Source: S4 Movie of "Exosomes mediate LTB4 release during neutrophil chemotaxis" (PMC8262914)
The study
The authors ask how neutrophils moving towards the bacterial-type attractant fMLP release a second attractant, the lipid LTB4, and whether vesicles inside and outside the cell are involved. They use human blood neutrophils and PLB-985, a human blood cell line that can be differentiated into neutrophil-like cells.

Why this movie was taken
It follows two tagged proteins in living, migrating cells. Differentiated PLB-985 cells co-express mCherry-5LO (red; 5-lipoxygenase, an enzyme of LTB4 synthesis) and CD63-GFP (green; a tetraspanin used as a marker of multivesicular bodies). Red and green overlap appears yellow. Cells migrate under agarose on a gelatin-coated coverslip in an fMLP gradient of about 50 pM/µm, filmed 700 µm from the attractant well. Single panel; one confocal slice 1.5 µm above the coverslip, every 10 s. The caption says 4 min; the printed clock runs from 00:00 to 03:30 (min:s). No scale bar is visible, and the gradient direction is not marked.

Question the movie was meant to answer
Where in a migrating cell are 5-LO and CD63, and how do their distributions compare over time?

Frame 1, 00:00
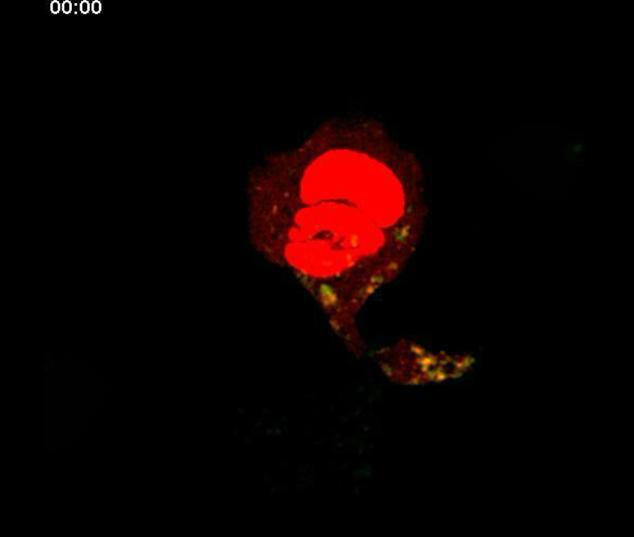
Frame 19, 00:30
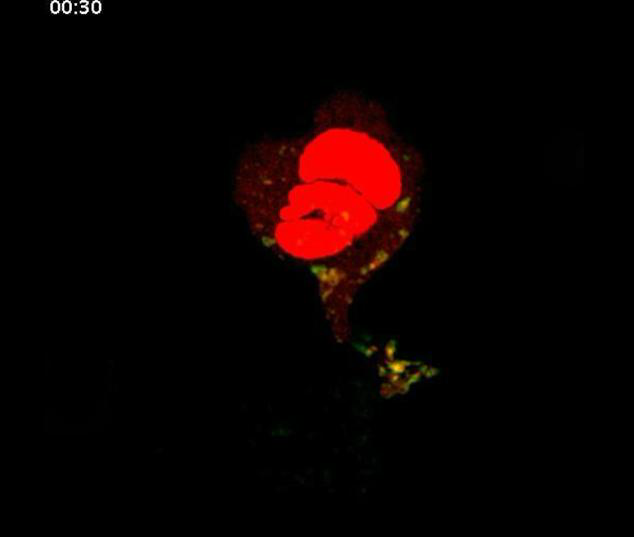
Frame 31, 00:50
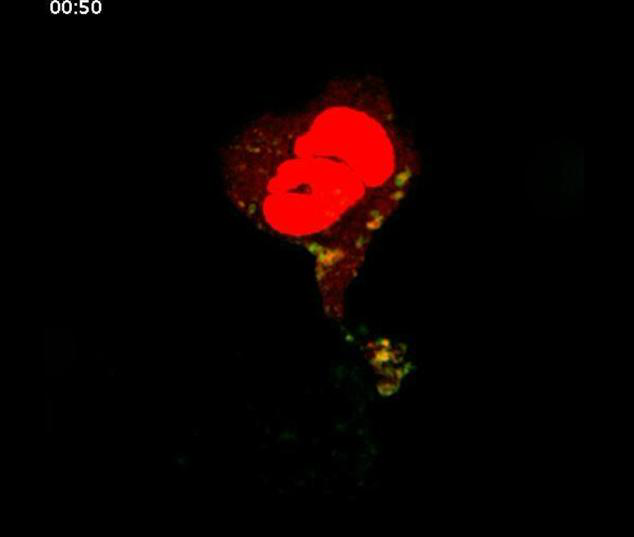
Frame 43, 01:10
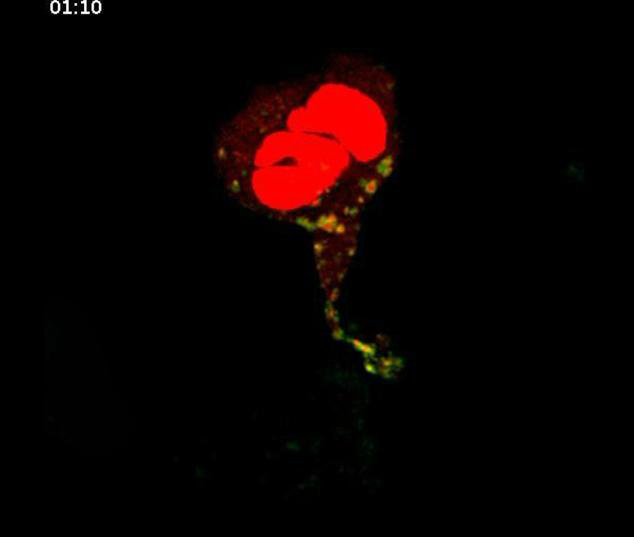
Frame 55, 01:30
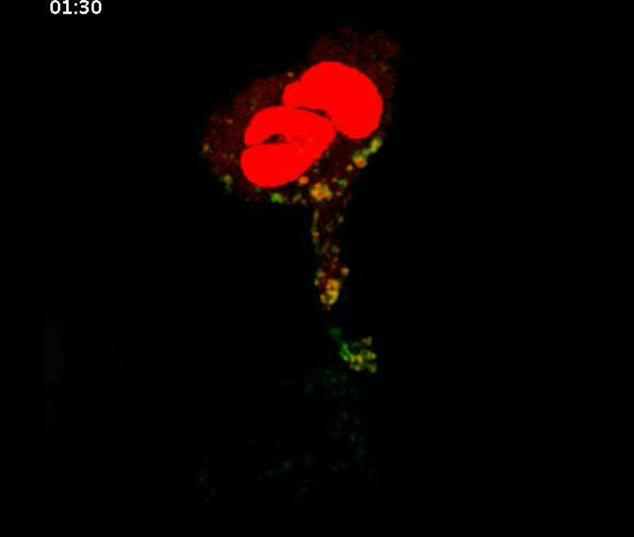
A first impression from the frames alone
The uropod cluster loses 5-LO in stages, first the diffuse pool and then from its puncta, while CD63 stays. Frames: the cluster starts as a 5-LO-filled piece with doubly labelled puncta. By 00:30 the diffuse 5-LO is largely gone, while total CD63 hardly changes. By 01:30 CD63 exceeds 5-LO, and by 03:00 almost only CD63 remains. My notes put the ratio change at about eightfold in puncta, against about a third near the nucleus, so bleaching of the whole cell is too small an explanation. Known: soluble enzyme can move independently of a tetraspanin in a membrane. Inference: contraction may expel cytosol first; then 5-LO leaves membranes, 5-LO-rich carriers move forward, or vesicle contents are released while CD63 remains in the membrane. That a uropod sheds the enzyme while keeping the marker is not explained by the background.

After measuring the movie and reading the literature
Crawling cell's tail loses enzyme, keeps vesicle marker
In the one filmed neutrophil-like cell carrying both labels, the clump at the tip of its tail lost almost all of its fluorescent 5-lipoxygenase over three minutes, first the area of spread-out enzyme and then the enzyme in the spots, while each spot stayed as bright in the vesicle marker CD63; where the enzyme went cannot be seen.

A neutrophil-like cell crawls up the field, dragging a clump at the end of its tail. At the start the clump is filled with mCherry-5LO and holds spots carrying both 5-LO and CD63-GFP. Three minutes later it is almost pure green. This is 1 of 1 cell with both labels; no other movie can repeat it, and the tests that would show cause (cytosolic reference, full volume, colour swap) cannot be run here.

The first reader's measurements hold. In CD63 spots of the clump, red falls from 117 to 16 between 0 and 180 s while green goes from 72 to 81; the ratio falls eightfold, to near that of a CD63-only body behind the cell. Spots near the nucleus, starting equally bright in both colours, end at 78 red and 77 green. Equal starts with unequal ends mean that uniform bleaching plus a display setting is not the whole cause, although general dimming explains roughly a 40% fall.

Two overlapping stages are present. Fitting red against green pixel by pixel, red not tied to CD63 falls from 25 to 8 in 30 s. Red per unit CD63 slips from 1.27 to 1.07, holds at about 1.0-1.15 until 70 s, then falls to 0.72 at 80 s and 0.23 at 180 s; near the nucleus it goes from 1.04 to 0.85.

Several results limit this. In the first stage the area of diffuse red shrinks, while its brightness persists until about 80 s, which fits contraction or thinning. Summed CD63 in the clump falls by about half; only CD63 per spot stays. The whole tail later turns green, and spots near the nucleus also lose red after 180 s. The sharp step at 70-80 s depends partly on hand-set windows.

The second stage begins when a bright neck joins clump and tail; the clump then loses more red than green and a yellow piece appears at the tail tip. I favour contraction of the cytosolic volume first, then forward movement of 5-LO-rich material and loss of 5-LO from remaining CD63 membranes. This is inference. The body does not gain red, and black clipping hides any faint deposit. Stronger bleaching masked by the saturated nucleus is not excluded, and single spots cannot be tracked at 10 s.

The paper reports only co-localization, and Fig 2C shows this cell at its most yellow moment. Later work describes 5-LO-bearing exosomes lacking CD63, the nearest known result. Nine searches found no report of this time course; the 2015 version could not be opened.

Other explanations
1. Bleaching or display scaling alone (about 12%). For: red falls everywhere, about 40% per CD63 in the body by 180 s and more by 210 s. Against: two sets of spots with the same starting red (117 and 124) and green end at 16 and 78; no whole-image bleach followed by a pointwise display curve gives two answers to one input. The plateau at 20-70 s followed by a drop is not a bleaching curve. What remains: stronger bleaching masked near the nucleus by resupply or glare from the saturated nucleus; untestable here.

2. Thinning or focus (about 18% as the whole cause, likely most of stage 1). For: one slice, a shrinking tail; diffuse area falls before its brightness does. Against, for stage 2: green spots stay equally bright and within 1 px of red, while red per CD63 falls fivefold. If the red 'in' spots is only cytosol around them, this rival gains.

3. Turnover of material: the late green cluster is different membrane and the yellow vesicles moved forward. This overlaps with the best explanation and is not counted apart. For: red-rich loss at 70-80 s, halved total green, later merging of tail and cluster. Single spots cannot be followed at 10 s.

4. Release of 5-LO-bearing vesicles or leakage at the rear, with CD63 kept in membrane (about 15%). For: the paper's exosome model; later work describes CD63-negative, 5-LO-containing exosomes. Against: no release event or deposit seen; the source paper finds CD63 on released exosomes.

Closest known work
PMC12922757 (opened, passages), nearest: states that the LTB4 enzymes, 5-LO included, load on nuclear-envelope buds that become MVBs releasing FLAP-positive, CD63-negative exosomes. Same: 5-LO carriers need not be CD63 carriers. Differs, and left as new: the time course of 5-LO loss from CD63-positive spots in one live retracting tail.

PMC8262914 (source, opened): same movie; reports co-localization at the trailing edge, not separation over time.

PMC4711796 (opened): commentary on the 2015 version; 5-LO exosomes leave the trailing edge. No time course against CD63.

PMC4221698 (opened): Rab27 and proposed primary-granule exocytosis at the rear aiding uropod release; no 5-LO.

PMC9786993 (opened): migrasomes can leak or rupture and release contents; a general theme, different structure and cargo.

The 2015 article PMC4704783 could not be opened, so it may hold something closer.

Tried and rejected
Whole-image bleaching and display offset: rejected as sole cause by the matched-brightness spots. Channel misregistration: at most 1 px per axis. Duplicate frames: accounted for. Matching red gain in the body: not seen. Red deposit on vacated ground: none displayed, but the background is clipped to zero, so no power. Repeat in S3: no second label and changing focus. Nuclear bleaching reference: saturated. S3 per-cell segmentation failed when two cells merged and was replaced by a fixed-radius window. Automatic cluster segmentation failed at 70-80 s and 160 s when the cluster joined the cell or fell outside the sizes listed, so windows were set by hand.

